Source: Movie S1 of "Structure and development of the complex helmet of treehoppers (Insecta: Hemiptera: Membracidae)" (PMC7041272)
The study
The authors examine the helmet of treehoppers, an enlarged pronotum (dorsal prothorax) on the back of the adult, and how it develops during the last nymphal instar. They use micro-CT, scanning electron microscopy and paraffin sections, with Antianthe expansa as the model species.

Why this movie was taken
It records eclosion, the imaginal molt from final-instar nymph to adult, in one Antianthe expansa. Late final-instar nymphs were collected in Costa Rica and filmed indoors with a hand-held type digital video camera. The insect is untreated; there are no markers, and colours are those of ordinary video. There is a single view, with the insect on a plant and a black border around the picture. The original recording of about 35 min was compressed into 21 s, so about 8 s of real time pass between distinct frames (calculated; most frames appear to be shown twice). No clock or scale bar is visible in the frames supplied.

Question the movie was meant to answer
What happens to the outer form of the animal, in particular its helmet, during the imaginal molt, and over what time?

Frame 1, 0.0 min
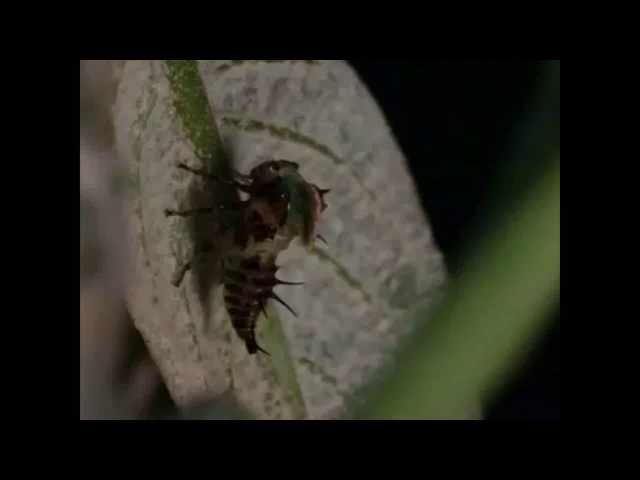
The molt is already under way: an *Antianthe expansa* adult is pushing back-first through a split in its last nymphal skin. The green, pink-edged hood bulging beyond the sharp edge of the old brown thorax is the adult pronotum, the dorsal plate of the first thoracic segment that forms the helmet. In treehoppers in general this plate develops as a complexly folded structure beneath the final nymphal cuticle and expands during adult ecdysis (PMC9174728), so the helmet seen here is probably still packed. In other insects, falling ecdysteroid and then ecdysis-triggering hormone, eclosion hormone and CCAP drive the shedding movements. Muscle contraction, often with swallowed air, pushes hemolymph forward to split the old cuticle and inflate the new one, and bursicon promotes hardening. The movie tests how quickly the packed helmet gains its outer form.

The insect clings to the leaf beside a vein, head upward, its old legs probably anchoring the skin it will leave behind. The head is still within the old head capsule, and the spiny old abdomen is still filled. The pale, smooth surface between old thorax and abdomen continues up under the hood, so it is probably soft adult body exposed by the split, perhaps with stretched membrane. How the split began was not filmed.

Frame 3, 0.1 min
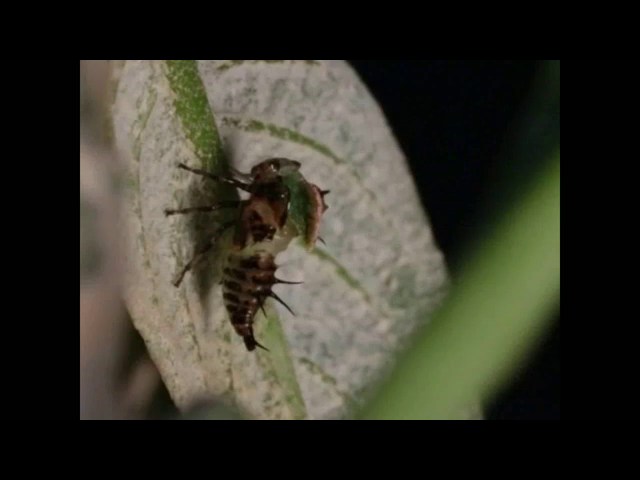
The adult keeps its back pressed out through the split while the old skin stays anchored, but it gains no visible ground in these few seconds. The old legs keep the same footholds, and the green pronotal hood stands in the same place beyond the edge of the old thorax. The tip of the old abdomen draws in by a few percent of the abdomen's length while the feet and leaf stay put. This would fit a contraction pushing hemolymph forward, but so small a movement could also be a postural twitch.

The animal's clearer colours come from the picture brightening, as the leaf does too, and not from new pigment. They show the split more plainly: a sharp rim of brown thoracic skin, then the green side of the adult pronotum below its pink crest, then a smooth pale band leading down toward the old abdomen. The adult cuticle is therefore pigmented before it is fully exposed. The head is still under the old head capsule. Helmet expansion has not begun in view.

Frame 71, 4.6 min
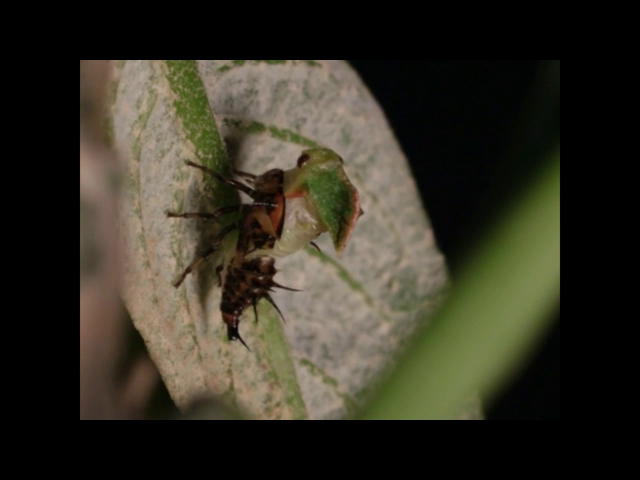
The adult goes on pushing out of its nymphal skin back first. The thorax bulges out steadily, and between about 3 and 4 minutes the head frees itself, its dark eye now clear of the empty head capsule. The old legs keep their footholds, anchoring the skin while the adult's own legs are still inside.

The tip of the old abdomen jerks in and out by a few percent of the abdomen's length from one frame to the next, without net shortening for the first 3 minutes. Afterward the old abdomen shortens and its pale intersegmental bands close up. Probably the adult abdomen is pumping, driving hemolymph into the thorax, and then starting to slide forward. The soft, pale thoracic flank, with wings still packed, fits an unhardened cuticle.

The helmet's hind end stands farther out as a short point. Its apparent broadening is largely exposure, though some inflation is possible. Dark streaks near the tip may be folds awaiting expansion.

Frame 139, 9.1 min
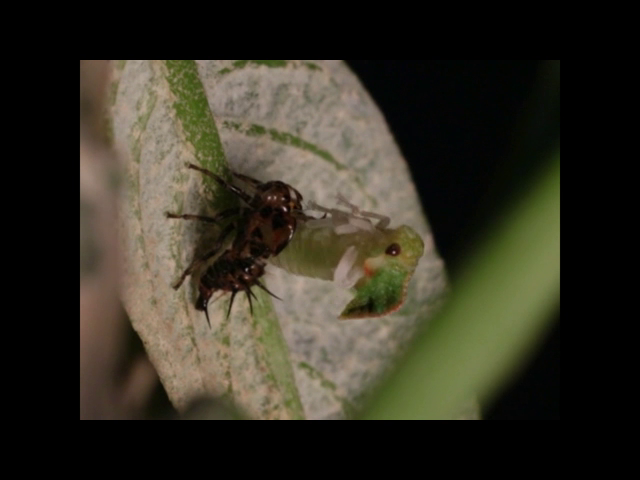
The adult is now drawing its legs, wings and most of its abdomen out of the nymphal skin, leaning back from the leaf until its head dips below the old thorax. The pale legs still run into the skin at 6.8 min; at least one pair is free by about 7.8 min, and more leg segments are clear by 9.1 min, though the hind legs may not be fully out. The still-gripping old legs and the abdominal tip inside the skin hold the animal up.

The ringed adult abdomen slides out as the old abdomen crumples and tilts up, supporting the earlier idea of forward sliding. Peristaltic contraction probably drives this, with gravity helping.

The wings spring free as short, pale, curled lobes, so hemolymph has not yet spread them. The helmet swings with the body but does not lengthen, and its tip stays dark-streaked. Extraction is therefore running ahead of major expansion, perhaps because soft legs must be freed before the cuticle stiffens.

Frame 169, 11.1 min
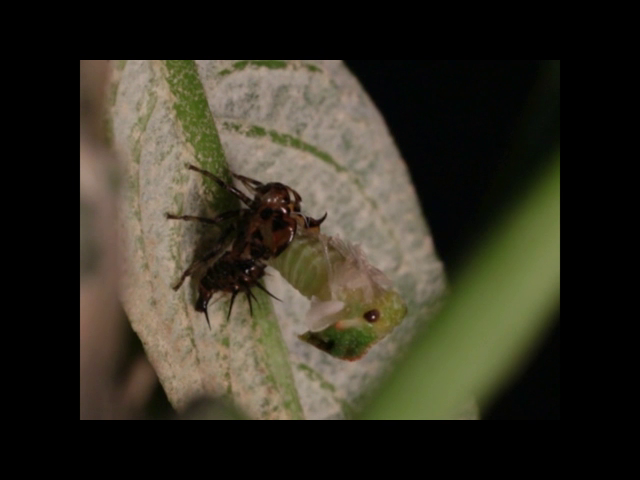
The adult sags into a head-down hang, most of its swing finished by about 10.4 min, and then stays nearly still. The abdominal tip remains inside the skin as its anchor, while the newly freed legs stop waving and fold against the underside. In periodical cicadas a similar backward bend lasts a few minutes, during which the insect gulps air and gravity draws the abdomen out, before it snaps forward and pulls the tip free (PMC10113369). The pause here may serve the same purpose; it probably also gives the soft legs time to stiffen, though neither air swallowing nor stiffness can be seen.

The near forewing changes from a narrow, curled lobe to a broader, smoother paddle, mostly between 9.7 and 10.4 min. Hemolymph may be starting to unfold it, although twisting toward the viewer could contribute. Abdominal rings become more distinct, perhaps through contraction or bending, but little more abdomen emerges.

A fine pale strand crosses the abdomen toward the old thorax; it could be a slender hind leg or a shed tracheal lining. The helmet tilts with the body and keeps its short, dark-streaked tip, so its major expansion still lags behind extraction.

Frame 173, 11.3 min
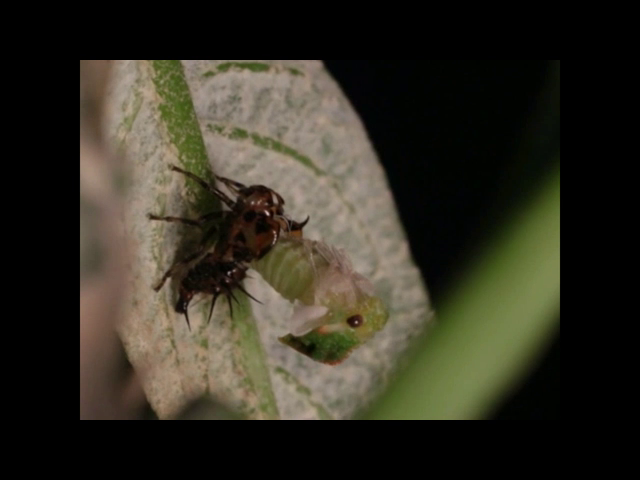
The adult is still in its head-down hang, now broken by one brief movement at about 11.2 min. The head and thorax dip away from the old skin, the folded legs lift off the underside of the abdomen and leave a visible gap, and the forewing swings across the helmet tip. Within about 4 s almost everything is back in place. The legs parting from the abdomen suggests active flexing, perhaps a test of whether they can yet reach and grip. The whole plant also shifts in view at that moment and stays shifted, so a jolt to the plant that set the soft body swaying is possible.

No more abdomen has come out, so this was not an extraction stroke, and the tip evidently still holds the body's weight. The legs return to their folded pose, which fits cuticle that is still stiffening, though stiffness cannot be seen directly. Wing and helmet return to their earlier shapes, with no lasting expansion. Fine white threads at the split are probably shed tracheal linings, which are also seen trailing from the skin in molting cicadas (PMC10113369); the strand across the abdomen remains unresolved.

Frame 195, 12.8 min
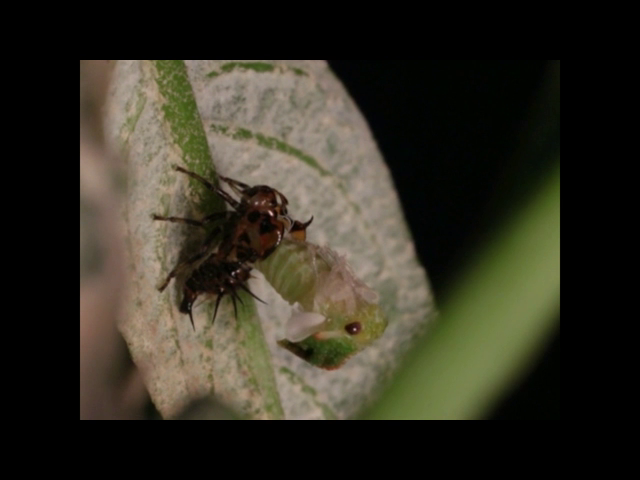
The adult is still resting in its head-down hang, with the abdominal tip held in the skin, but its legs are becoming more restless. From about 12.0 min, leg ends lift away from the folded bundle and change position. At about 12.5 min the head and thorax dip briefly while a leg tip stands out, and the body has mostly recovered by 12.8 min. These small, separate leg movements favour active flexing over passive sway, and probably mean the muscles are working against cuticle that is gradually stiffening. No leg reaches the old skin, and no further abdomen comes out.

The pale strand across the abdomen appears to join the leg bundle, which makes a folded hind leg more likely than a tracheal lining.

The near forewing looks slightly broader and rounder by the end, perhaps from slow hemolymph filling, though its swing and twist could account for this. The helmet keeps its short, dark-streaked tip and outline, so the hang is not yet its main expansion phase.

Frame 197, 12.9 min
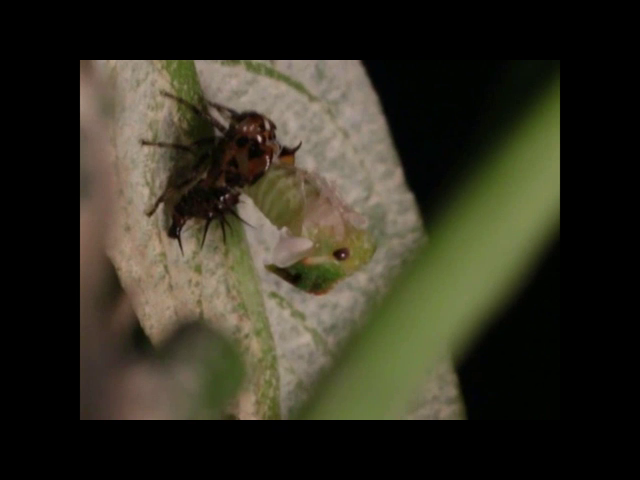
The adult continues its head-down rest, with no visible progress in extraction or expansion over these few seconds. The whole plant shifts in view with the insect, most likely because the camera was re-aimed, so this displacement is not a body movement. Relative to the old skin, the head and thorax keep almost the same position. The abdominal tip is still held inside the skin, and the free legs remain folded along the underside, at most slightly tidier than before.

The near forewing keeps its short, pale paddle shape, and the helmet its dark-streaked tip and outline. The leg flexing seen earlier therefore comes in separate bouts with still periods between them, which fits a wait for the soft legs to stiffen, although stiffening itself cannot be seen. So brief a stillness does not show that hemolymph flow into the wing or helmet has stopped, because slow filling could go undetected.

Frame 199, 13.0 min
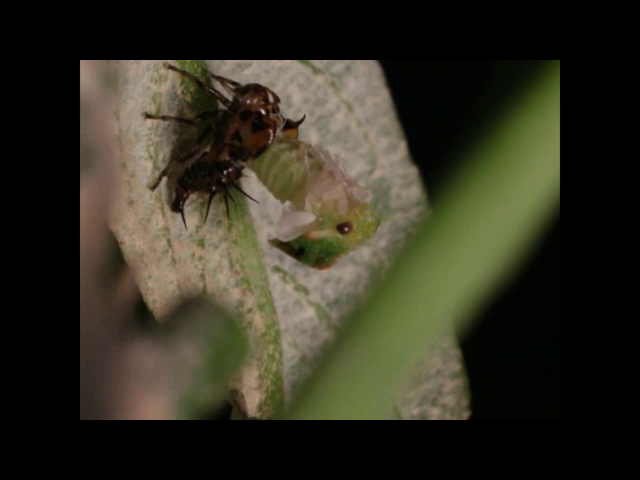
The adult is still resting in its head-down hang, and nothing in its body visibly advances over these few seconds. The shed skin, the leaf and the out-of-focus plant parts all shift together with the insect, which again points to the camera being re-aimed. Measured against the old skin, the eye, forewing tip and helmet tip keep almost the same spacing, so the abdomen has neither slid farther out nor contracted noticeably.

The abdominal tip, still gripped in the skin, continues to carry the body's weight, and the legs stay folded without another flexing bout. This extends the still period already described and fits waiting for the legs to stiffen, though stiffening remains inferred. The forewing is still a short, pale lobe and the helmet's dark-streaked tip has not lengthened, so any hemolymph-driven filling is too slow to detect here.

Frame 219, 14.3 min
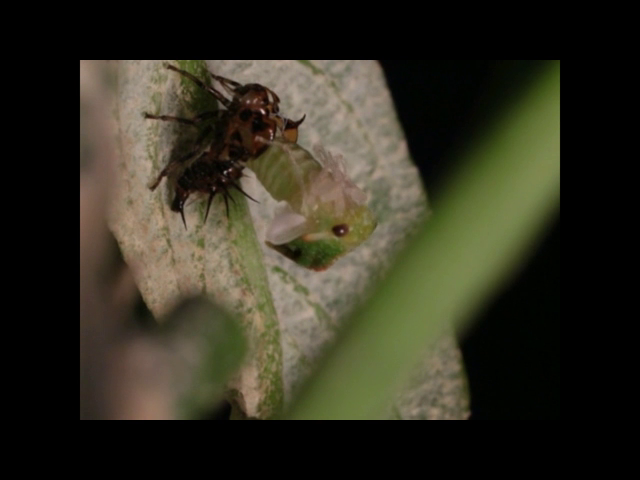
The adult ends its rest with a vigorous bout of leg movement, the strongest of this hang. It stays almost motionless until about 13.9 min. Then, at about 14.1 min, the head and thorax dip, the leg bundle opens away from the abdomen, and one long, slender leg stretches past the forewing toward the leaf vein. The pale strand leaves the abdomen as this leg appears and returns when the legs refold, so it is very probably a hind leg rather than a tracheal lining, and at least that leg is free.

By 14.3 min the body has swung back, but the legs have not settled into quite their old positions: the slender leg now lies along the abdomen with its end near the old thorax. The reach suggests legs that are becoming stiff enough to use, though no secure grip is visible. The abdominal tip still holds the animal. The forewing has changed angle more than size, and the helmet tip has not clearly lengthened.

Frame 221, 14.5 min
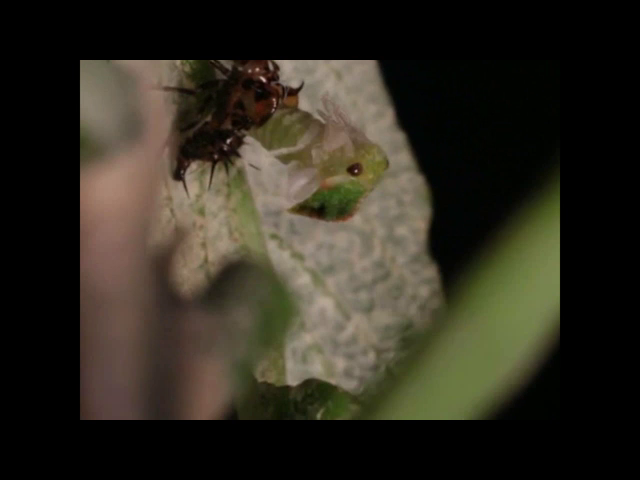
The adult begins to lift itself out of the head-down hang, curling its underside up toward the old skin. The plant again slides through the view as the camera moves. Measured against the old thorax, though, the head rises in both steps, and by 14.5 min the eye is clearly closer to the skin and farther out from the leaf. The exposed abdomen looks shorter and more bent, which fits ventral and longitudinal muscles pulling the thorax up around the held abdominal tip. The earlier dips recoiled within seconds, whereas this rise keeps building, so it could be the start of the sit-up that ends the hang in cicadas.

The leg bundle rises with the thorax but grips nothing yet. The slender hind leg swings from along the abdomen to across it, its end pointing toward the leaf vein, so it is moving freely.

The forewing now hangs at a new angle, and the helmet keeps its length and dark-streaked tip. The animal is therefore repositioning before any major expansion.

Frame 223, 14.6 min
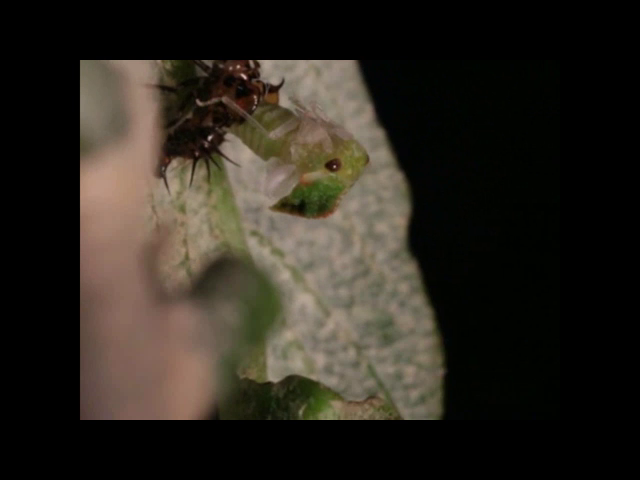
The adult now brings a free hind leg back over its old skin, the first time a foot has reached the surface it will probably need to climb. The slender leg swings off the abdomen, straightens, and lies across the old thorax with its end bent, probably at the tarsus. It is in nearly the same place on the skin in two successive views about 4 s apart, whereas the earlier reach had folded back by the next view. That suggests contact, perhaps a first foothold, but the interval is short and a leg merely held in front of the skin would look the same.

The head's rise has paused rather than continued: the eye and helmet tip keep their distances from the old thorax. Holding this curl probably needs sustained muscle contraction, since the abdominal tip is still in the skin and the other legs remain bunched.

The uncovered abdominal rings show no clear further extraction. The forewing mainly turns, and the helmet does not lengthen.

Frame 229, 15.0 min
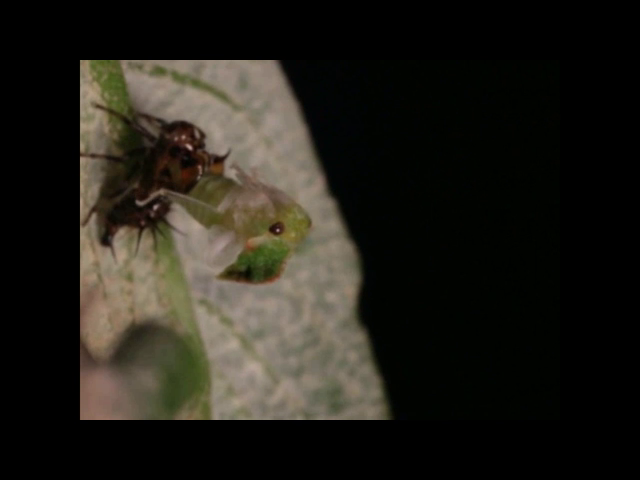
The adult is shifting its free hind leg over the old skin while curling a little more tightly. This weakens the idea that the leg had found a foothold. Its bent end slides from the old thorax toward the spiny old abdomen, moving slightly at first and again by 15.0 min. A fixed foot would have stayed put, so the leg is probably still searching, or sliding over smooth cuticle before its claws catch.

The animal and leaf travel together as the camera moves. Against the old skin, however, the head rises slightly by about 14.8 min and then holds, tilting up relative to the helmet tip. This fits small muscle contractions that are sustained between steps, with the held abdominal tip still serving as the pivot. The slender leg is not clearly pulling the body up, and the other legs stay bunched.

No further abdomen emerges. The forewing hangs more steeply without clear growth, and the helmet keeps its length and dark-streaked tip, so repositioning still precedes major expansion.

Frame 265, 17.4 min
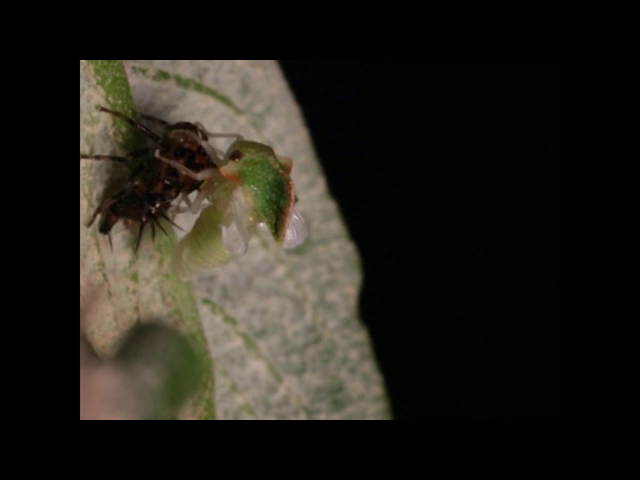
The adult completes its sit-up, grips its old skin and pulls its abdomen free, so the legs replace the held abdominal tip as its support. The rise starts with a relapse: at about 15.1 min the head and thorax drop back toward the hang while the legs spread and the hind leg slips off the skin, recovering about 4 s later. From then to 16.6 min the head climbs to the level of the old head while the abdomen bows, probably through sustained ventral muscle contraction. The hind leg repeatedly leaves the skin and returns, so its earlier contact was not a lasting foothold.

By 17.0 min legs reach the old head, thorax and abdomen. Between about 17.3 and 17.4 min, one frame to the next, the abdominal tip comes out and the abdomen hangs outside the skin, blurred as if still swinging. This order supports the hanging pause as time for the legs to become able to bear weight.

The forewings remain short, crumpled lobes. The helmet looks longer from eye to tip as the body turns side-on, but it only regains the length it showed in a similar view at 4.6 min, so this is perspective and not inflation. Its dark streaks are still there.

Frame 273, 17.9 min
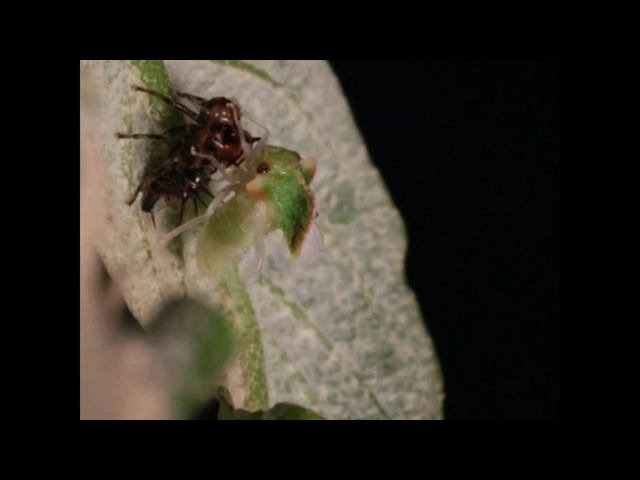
The adult, now free of its skin, lowers itself into a hanging posture from its legs, the position in which the soft wings and helmet can expand without obstruction. Most of the drop comes between 17.4 and 17.6 min: the head sinks from near the old head to beside the old thorax, then holds. A slender foreleg still reaches the old head, and the old feet have not slipped, so the new legs can evidently bear the body's weight, supporting the idea that they stiffened during the rest.

One hind leg extends past the old abdomen, folds in briefly, then reaches out again, probably seeking a foothold on the leaf. The body also rolls slightly, so the far lateral horn of the pronotum stands out more fully beside the near one.

The near forewing looks somewhat longer, perhaps because hemolymph is entering, but it remains a small translucent lobe and its angle has changed. The helmet gains no clear length and its tip is still dark-streaked, so it is still packed when the body comes free.

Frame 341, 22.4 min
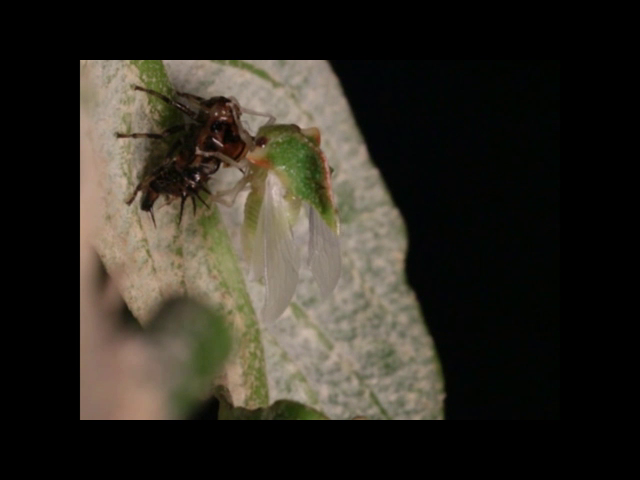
The adult is now inflating its wings, and its helmet is probably lengthening with them. Between 17.9 and 22.4 min the near forewing lengthens about 1.7-fold. It first extends as a narrow strip with a curled tip, until about 20.9 min, then opens by 21.6 min into a broad, pleated blade with longitudinal lines, probably veins. Hemolymph driven forward by abdominal contraction probably spreads the soft wing layers, with gravity helping. The abdomen looks narrower by the end, which fits, but it has also turned and is partly hidden by the wing.

The distance from eye to helmet tip grows gradually by roughly a quarter. The tip draws out into a finer point, and its dark streaks become less prominent, suggesting folds opening. The body's turn, strongest between 20.9 and 21.6 min, exaggerates this gain, but about half of it comes before the turn, which makes perspective alone less likely.

The outstretched hind leg folds in by 19.4 min. The forelegs still hold the skin as the body lifts closer to it.

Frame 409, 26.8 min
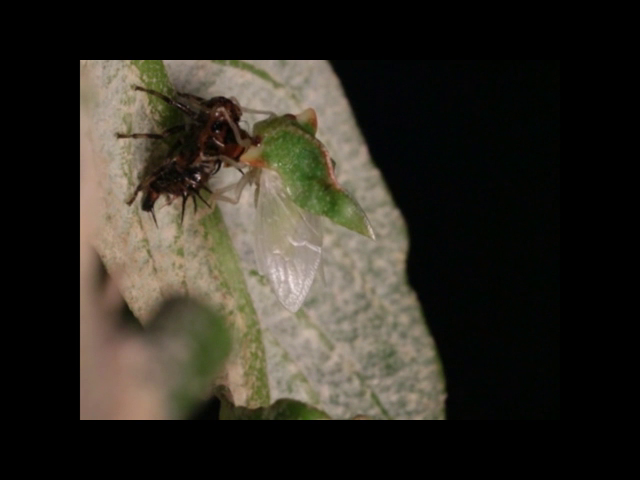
The adult is now inflating the rear of its helmet while its wings, already near full length, flatten. From about 23.1 min the distance from eye to helmet tip rises steadily, by roughly a quarter overall. The skin and grasping legs stay put and the front of the pronotum and its lateral horns change little, so real growth of the posterior process is more likely than perspective. The process changes from a thin, downturned point to a plump, smooth spike lifted clear of the wings, and its dark streaks almost vanish. This supports the folding idea: hemolymph pressure probably opens packed soft cuticle, though cell growth cannot be excluded from this view.

The near forewing gains breadth rather than length. Its pleats smooth out and it turns clearer, leaving a pale transverse crease from about 25 min, perhaps a remaining fold or a flexion line. The far wing turns edge-on and slips behind it, probably as the wings draw together over the abdomen.

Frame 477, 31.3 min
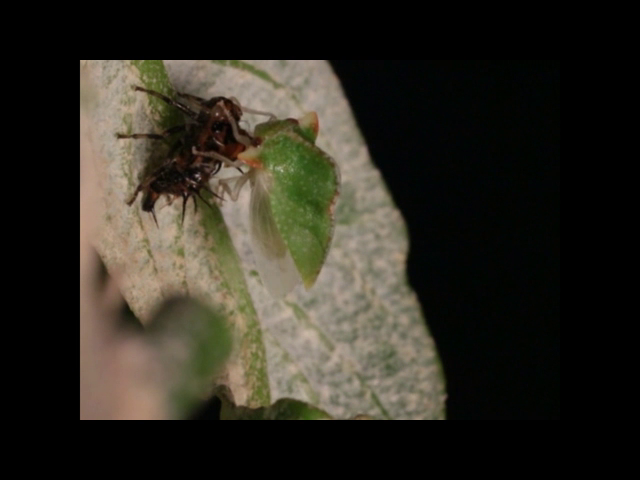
The adult is now giving its helmet nearly its adult profile, mainly by filling out the back rather than lengthening. Eye-to-tip distance hardly changes, but the posterior process settles slightly at first and from about 27.6 min swings steadily down over the wings, by very roughly 25 to 30 degrees in all, while deepening at its base. The notch between front hump and process becomes much shallower but still shows as a kink in the crest, and the pink margin thins. The head, horns and shed skin stay put, so this is not whole-body rotation. Hemolymph pressure probably unfolds packed dorsal cuticle; extending the upper wall more than the lower would push the process down. The upward lift I noted earlier was therefore a passing stage.

The wings draw in beneath the helmet and look narrower, probably settling roof-like over the abdomen, whose darker form seems to show through. The forewing's crease fades by 30.6 min, favouring a temporary fold over a flexion line, although the wing's changing angle also dims its glare. By 31.3 min the legs shift their holds.

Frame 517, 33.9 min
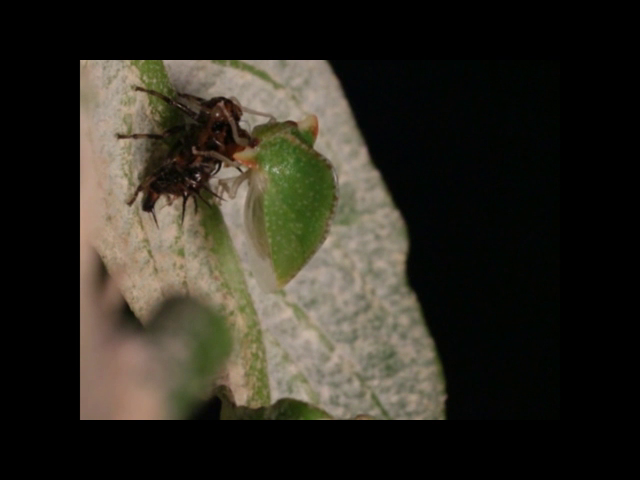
The adult is smoothing out the last large folds of its helmet, whose expansion is slowing toward an end. The posterior process swings farther down over the wings, mostly before about 32.6 min and only slightly afterwards, with no clear gain in length. The remaining kink in the crest and a shallow crease across the flank disappear by about 33.1 min, leaving the crest an even curve. Hemolymph pressure probably pushes out this remaining slack, and the swing slows as the wall becomes taut.

Pale spots stand out more evenly across the flank, perhaps pits or hair bases spread apart as the cuticle flattens. The helmet covers more of the wings, and its tip nearly reaches theirs. The wings stay translucent and the body green, with no obvious darkening. Shape is therefore established before any visible tanning, although hardening itself cannot be seen. The legs keep their holds on the old skin.

